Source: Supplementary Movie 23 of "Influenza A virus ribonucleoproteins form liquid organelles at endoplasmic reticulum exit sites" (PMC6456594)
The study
The influenza A genome is eight RNA segments, each packed with nucleoprotein (NP) and a polymerase (PB1, PB2, PA) as a viral ribonucleoprotein (vRNP). vRNPs replicate in the nucleus, are exported, and collect in cytosolic spots that the authors call viral inclusions. They tag vRNPs with GFP to study these inclusions in live cells.

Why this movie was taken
It belongs to the basic description of individual inclusions under time-lapse. The cell is most likely human A549, infected with PR8 virus. The single grey channel is a GFP tag on vRNP protein: probably PA-GFP encoded by the virus, though the other system used, transfected GFP-NP plus PR8, cannot be excluded. No description of this movie was available, so time after infection and any treatment are unconfirmed; similar movies were taken at 10 to 16 h. One panel. The printed clock runs from 00:00 to 05:00 (read as min:s); 151 frames, so about 2 s apart. Scale bar 10 µm.

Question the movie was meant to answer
How do individual inclusions behave over five minutes in position, shape, size and number?

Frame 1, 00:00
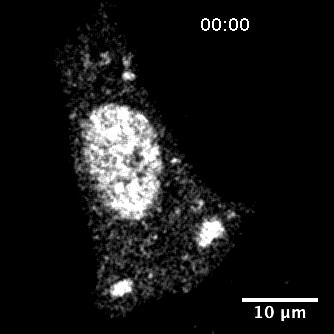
The infected cell is running influenza's genome supply line: viral polymerase and NP build vRNPs in the nucleus, vRNPs are exported, and they gather in cytosolic inclusions. Other work shows that these inclusions hold vRNPs together with Rab11 vesicles, form near ER exit sites and behave like liquid droplets, and they are thought to be where the eight different segments meet and pair before reaching the plasma membrane for budding. Here the GFP tag, probably on PA, reports viral protein and not RNA, so nuclear signal can include polymerase not yet built into vRNPs.

The cell is at a stage when the nucleus still holds a large tagged pool, patchy with darker gaps that may be nucleoli or dense chromatin, while export has already supplied the cytoplasm. Two large inclusions, about 3 to 4 µm long, lie far from the nucleus near the cell's edge, among much smaller spots and a faint, grainy cytosolic pool. Their irregular outlines suggest either clusters of smaller units or droplets deformed by membranes and cytoskeleton; one frame cannot decide.

The next five minutes test this: liquid-like bodies should change shape, fuse, divide and exchange material, whereas solid aggregates should keep their form, whether or not they move.

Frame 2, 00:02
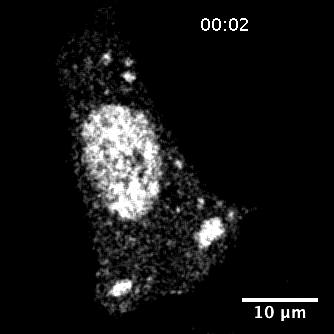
Over two seconds, the inclusions almost all hold their places, and only one small vRNP-bearing body clearly shifts. The spot beside the nucleus moves by roughly 0.6 µm, about 0.3 µm/s if it is the same body, while the other small spots stay within about 0.3 µm. That step is compatible with a short motor-driven run of Rab11-linked material, but also with diffusion or drift through the focal plane, and one step cannot separate these. The large inclusions are probably held by their size and drag, or by ER and cytoskeleton; stillness over this interval does not make them solid, and their slight edge changes are within noise.

In the nucleus, the darker gap on the side facing the cytoplasmic spot persists, as a nucleolus or dense chromatin would. About half of the variation in the finer patchiness also repeats from one frame to the next, so it mixes real nuclear organisation with detection noise.

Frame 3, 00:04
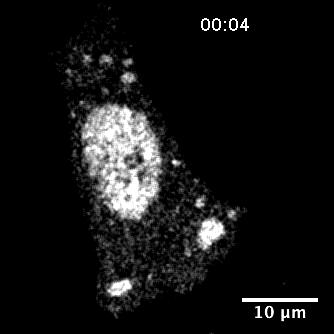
The vRNP-bearing bodies mostly stay put over these two seconds, including small ones. The paired spots beyond the nucleus and the spots flanking the larger inclusion keep their places to within about 0.2 to 0.5 µm. Small size alone therefore does not free an inclusion to travel. Some small inclusions are probably tethered to ER or caught in the cytoskeleton, with only occasional motor-driven steps. The spot beside the nucleus shifts by about 0.5 µm back toward where it started, which looks more like jitter around a site than directed transport. A few of the faintest puncta vanish or brighten, more likely by crossing the focal plane or through noise than by dissolving or assembling.

Both large inclusions persist without visible fusion or fission, and the slight rounding of the larger one is within flicker. In the nucleus, the persistent gap is roughly 1 by 1.7 µm, with a smaller one about 2.5 µm away, strengthening the nucleolus reading.

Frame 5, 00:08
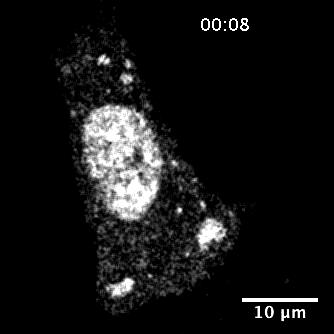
The cell's vRNP supply now looks like a few anchored inclusions with small bodies flickering around them. The small tagged body between the nucleus and the larger inclusion brightens, having dimmed to near background four seconds earlier, and it sits within about 0.4 µm of where a weak spot lay at 00:00. It is probably one tethered body, perhaps Rab11-linked, bobbing through the focal plane rather than a new arrival. The spot beside the larger inclusion shrinks a little meanwhile, but no connecting bridge or path is seen.

Beyond the nucleus, one spot dims where it stands and is lost as its neighbour brightens and looks two-lobed. Because it does not approach that neighbour, defocus or loss of material fits better than fusion. The spot beside the nucleus shifts only about 0.2 µm in four seconds, weakening the case for sustained motor transport.

Both large inclusions hold their places, with ragged edges that change no more than flicker. The nuclear gap persists.

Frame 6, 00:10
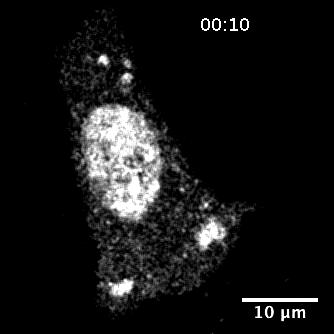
The small vRNP-bearing bodies keep flickering in the imaged plane while the larger inclusions stay anchored. The body that had just brightened between the nucleus and the larger inclusion falls back to near background after two seconds. A spot about 2.7 µm away is clearer now, but a faint signal was already there, so this is not evidence of a fast motor run. Because the body has dimmed and brightened at this one site before, bobbing through the focal plane fits better than departure on a carrier or rapid disassembly. The spot beside the nucleus also dims, leaving a weak signal about 0.9 µm away that may be the same body, so its track stays uncertain rather than ending. The spot flanking the larger inclusion survives and shifts about 0.4 µm, with no sign of merging.

The larger inclusion now shows two brighter lobes with a dimmer cleft, which favours a cluster of units slightly, but the lobes remain joined and one noisy frame does not show fission. Beyond the nucleus, a two-lobed spot looks compact; its lobes lie too close together to call this fusion.

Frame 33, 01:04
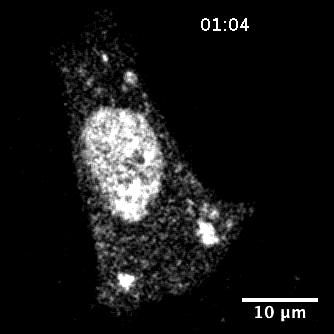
Over this minute one pair of small inclusions merges and the larger inclusion starts to come apart. Beyond the nucleus, two spots about 1.9 µm apart become linked by 00:18 to 00:20 into a body about 3 µm long, which shortens and is round, about 1.5 µm across, by 00:48. Linking, then rounding with most of the area kept, fits fusion of liquid-like bodies.

The larger inclusion turns its long axis upright by 00:48. It shows two joined lobes at 00:56; by 00:58 a gap parts them, and over the next six seconds the lobe facing the nearby cell edge loosens into faint pieces, leaving a body about 4 µm long. This fits partial fission or dispersal of a cluster of vRNP-bearing units, perhaps pulled by ER or motors, but the lobe could also be tilting out of focus.

The other large inclusion, elongated before, is compact and roughly 2 µm across by 00:54, then angular again, having moved about 1 µm. Such deformability argues against a rigid aggregate, though simple surface-tension rounding would not restore corners. The nuclear gap persists, supporting a nucleolus.

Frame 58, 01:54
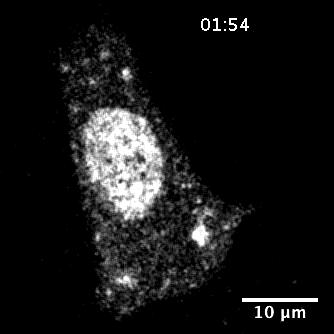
A short-distance fusion now plays out at the larger inclusion. The loosened material on its cell-edge side gathers into a distinct body by 01:18, roughly 2.5 by 1.7 µm at 01:20, with dark cytoplasm between the two. A bridge forms at 01:24, is continuous by 01:28, and by 01:42 one tapered body remains, rounded at 01:46 to 01:48. The authors' "Complex" box, flashing from 01:14, probably marks this. Cohesive, droplet-like units brought together by ER or cytoskeleton would behave this way. The union is not complete: total bright area falls by about a quarter, and faint material lingers where the smaller body lay, so some vRNPs dispersed or left the focal plane. The inclusion then turns angular again and shifts about 1 µm.

The second inclusion, still compact at 01:36, loses its bright core by 01:44 and becomes a grainy patch about 2 µm across, with brighter points flickering through 01:54. Its units may be spreading apart, or it may be leaving focus.

Beyond the nucleus, one small body fades in place by 01:54. The nuclear gap persists.

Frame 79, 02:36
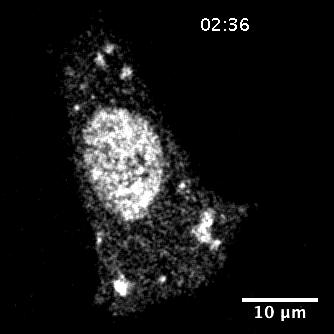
The larger inclusion now divides. An arm reaches toward the cell edge from 02:02 to 02:06, its link thins at 02:08, and by 02:10 a satellite about 1.5 µm across stands apart, roughly 2.3 µm from the core. It stays separate to 02:34, and a bridge returns only at 02:36. This fits fission of a deformable body, with ER or cytoskeletal pulling as the probable force; a link outside the focal plane cannot be excluded. The "Complex" box flashes until 02:18, so the authors probably count this with the earlier fusion.

The faint material left on the other side meanwhile condenses into a lobe again. A narrow neck at 02:26 has thickened by 02:30, consistent with re-joining of separated units, so the inclusion is a bent chain about 4.5 µm long, or 5.5 µm with its satellite.

The second inclusion regains a bright core by about 02:02, is nearly round at 02:32 and bears a short projection by 02:36. Its loosening lasted only about 20 seconds: either its units regrouped, or it returned to focus.

Beyond the nucleus, two clear bodies about 1.9 µm apart now sit beside the persistent one, so inclusion number fluctuates rather than steadily falling.

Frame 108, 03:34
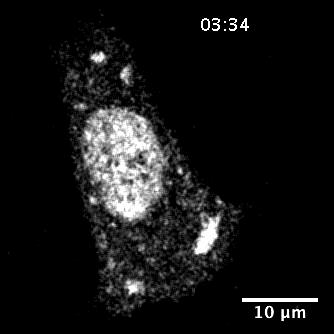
Two fusions consolidate this cell's inclusions. At the larger one, the satellite shed earlier is bridged again and drawn back in between 02:36 and 02:42. Material then bulges into a lobe at the far end at 02:48 to 02:50, and by 02:54 to 02:56 the units form one nearly continuous rod. A bend is still present at 03:24; over the next ten seconds it straightens, leaving a body about 6 µm long and 2 to 2.5 µm wide. Losing a bend this quickly shows a deformable body, while staying a rod suggests that ER membranes or cytoskeleton stretch or align it. A thin prong shows at one end from 03:28.

Beyond the nucleus, the two neighbouring bodies touch at 02:50 to 02:52, stay joined by a thin hook until about 03:04, and are one body about 2 µm across by 03:10. Their combined area is kept, so fusion fits better than loss of one member.

The second inclusion has moved about 1.7 µm farther from the nearby cell edge and dimmed, becoming grainy and two-lobed. This fits loose units regrouping, or partial defocus. The nuclear gap persists.

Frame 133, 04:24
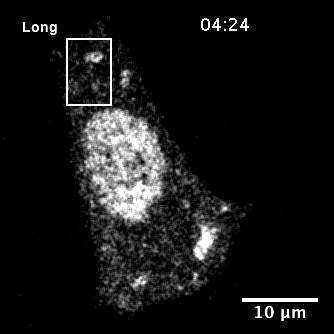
The inclusions are still dividing, loosening and regrouping, and the larger one largely keeps its rod form. It has shifted nearly 1 µm and shortened slightly to about 5 µm. A waist near one end at 04:12 to 04:16 fills by 04:20, so that constriction does not become fission. This supports a cohesive, deformable body, probably constrained by ER or cytoskeleton. The second inclusion has thinned into a dim streak about 1 µm farther inward, fitting dispersed units or departure from focus.

Beyond the nucleus, the compact neighbour of the boxed body stretches from 03:46 and by 03:54 to 04:04 is two beads nearly 2 µm apart. They draw together again by about 04:12 to 04:14, so this looks like a reversible fission. The authors' "Long" box appears at 04:22 and probably means fusion over a long distance. The bright body inside it is stretched but has moved only about 0.5 µm since 03:34; a much fainter spot lies about 4 µm away, toward the nucleus.

A small body between nucleus and larger inclusion holds its place from about 04:04, fading by 04:24, which supports transient tethering. The nucleus keeps its strong tagged pool, so general bleaching does not explain the dimmer inclusions.

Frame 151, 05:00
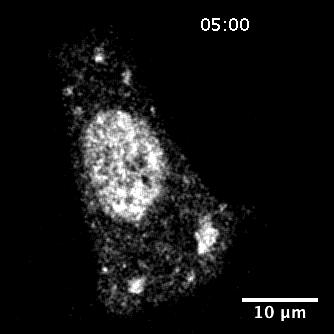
Inside the "Long" box, a faint tagged body appears to reach the bright one beyond the nucleus. From about 4 µm away at 04:24 it closes to 2 µm by 04:36, touching it, and is no longer separate at 04:38. The bright body then stretches to about 3 µm at 04:44 and is compact again by 04:48. This matches a long-distance fusion, perhaps along a microtubule or ER tubule, but the approaching body barely exceeds noise, so confidence rests partly on the authors' box. A separate small body near the cell edge, about 5.5 µm away and on and off since 04:26, is steady from 04:46 and takes no part.

The larger inclusion pulls in its rod form: by 04:54 most of its tagged vRNP material sits in a nearly round body about 2.5 to 3 µm across, with a dim tail where the rod's far end lay. By 05:00 it is angular again, so rounding and stretching still compete. The second inclusion, faint through 04:40, regains a bright core only in the last seconds, by regrouping or by returning to focus.

Over five minutes, the major inclusions stay in their neighbourhoods yet change shape, divide and merge within tens of seconds. This favours deformable, exchanging assemblies over rigid aggregates, without proving liquidity.

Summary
Influenza polymerase and NP assemble vRNPs in the nucleus; exported vRNPs gather in cytosolic inclusions, which other work links to Rab11 vesicles and ER exit sites, with the ER supporting their fusion, fission and sliding (PMC10695400). Here the nucleus kept a strong tagged pool around a persistent gap, probably a nucleolus, while the inclusions remodelled far faster than export visibly changed.

The larger inclusion loosened a lobe at 00:58 to 01:04, and that material regathered into a separate body by 01:18 and fused back from 01:24 to 01:42. It shed a satellite by 02:10, took it back by 02:42, became a rod by about 02:54, and gathered into a rounder body with a tail by 04:54. The kymograph shows its material as an almost unbroken band.

The second inclusion compacted by 00:54, lost its core from 01:44 to about 02:00, was dim for most of 03:36 to 04:56 and regained a core at the end. Small bodies fused, divided and flickered. Droplet-like cohesion probably competes with pulling or restraint by membranes and cytoskeleton.

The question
Largely answered. Position: inclusions wander but stay local. From 00:00 to 05:00 the larger shifts by about 0.8 µm net and the second by about 2 µm, with larger excursions between. Shape: both deform within seconds (00:56 to 01:04, 01:44 to 01:54, 03:24 to 03:34). Size: the larger one's visible length varies from about 3 to 6 µm, but one plane cannot give volume. Number: two major inclusions persist while small bodies fluctuate without a clear trend, partly because they fuse (00:18 to 00:48, 02:50 to 03:10) and divide reversibly (03:54 to 04:14). The larger inclusion shows both a fusion (01:24 to 01:42) and a fission with re-fusion (02:10 to 02:42), which the authors' "Complex" box overlaps from 01:14 to 02:18. Their "Long" box, 04:22 to 04:40, probably marks a long-distance fusion of a faint body, close to the noise. Contacts above or below the plane remain unseen.

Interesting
First, two sites beyond the nucleus hold small inclusions through most of the movie, one almost without a break, despite fusion, fission and dimming. ER exit sites might retain or rebuild them. Confidence is high for recurrence, low for cause. Imaging Sec31 and an ER marker alongside, in 3D, would test this.

Second, the larger inclusion twice parts and rejoins: the first piece merges again about half a minute after loosening, and the second stays apart for about 25 s before returning. A shared ER tubule or microtubule could keep the pieces close enough to meet again. Confidence is high for the events, low for mechanism. Fast volumetric imaging with labelled ER and microtubules, with and without nocodazole, would separate these. The kymograph's step near 02:48 belongs to this reshaping, since the whole inclusion's centre does not jump then.

Third, the second inclusion loses and regains its core, first for about 20 s and later for more than a minute. It may be a reversible cluster of vesicle-linked units. Confidence is low to moderate, since defocus could imitate it. Photoconverting the compact core and following it in 3D would show whether the same material returns.

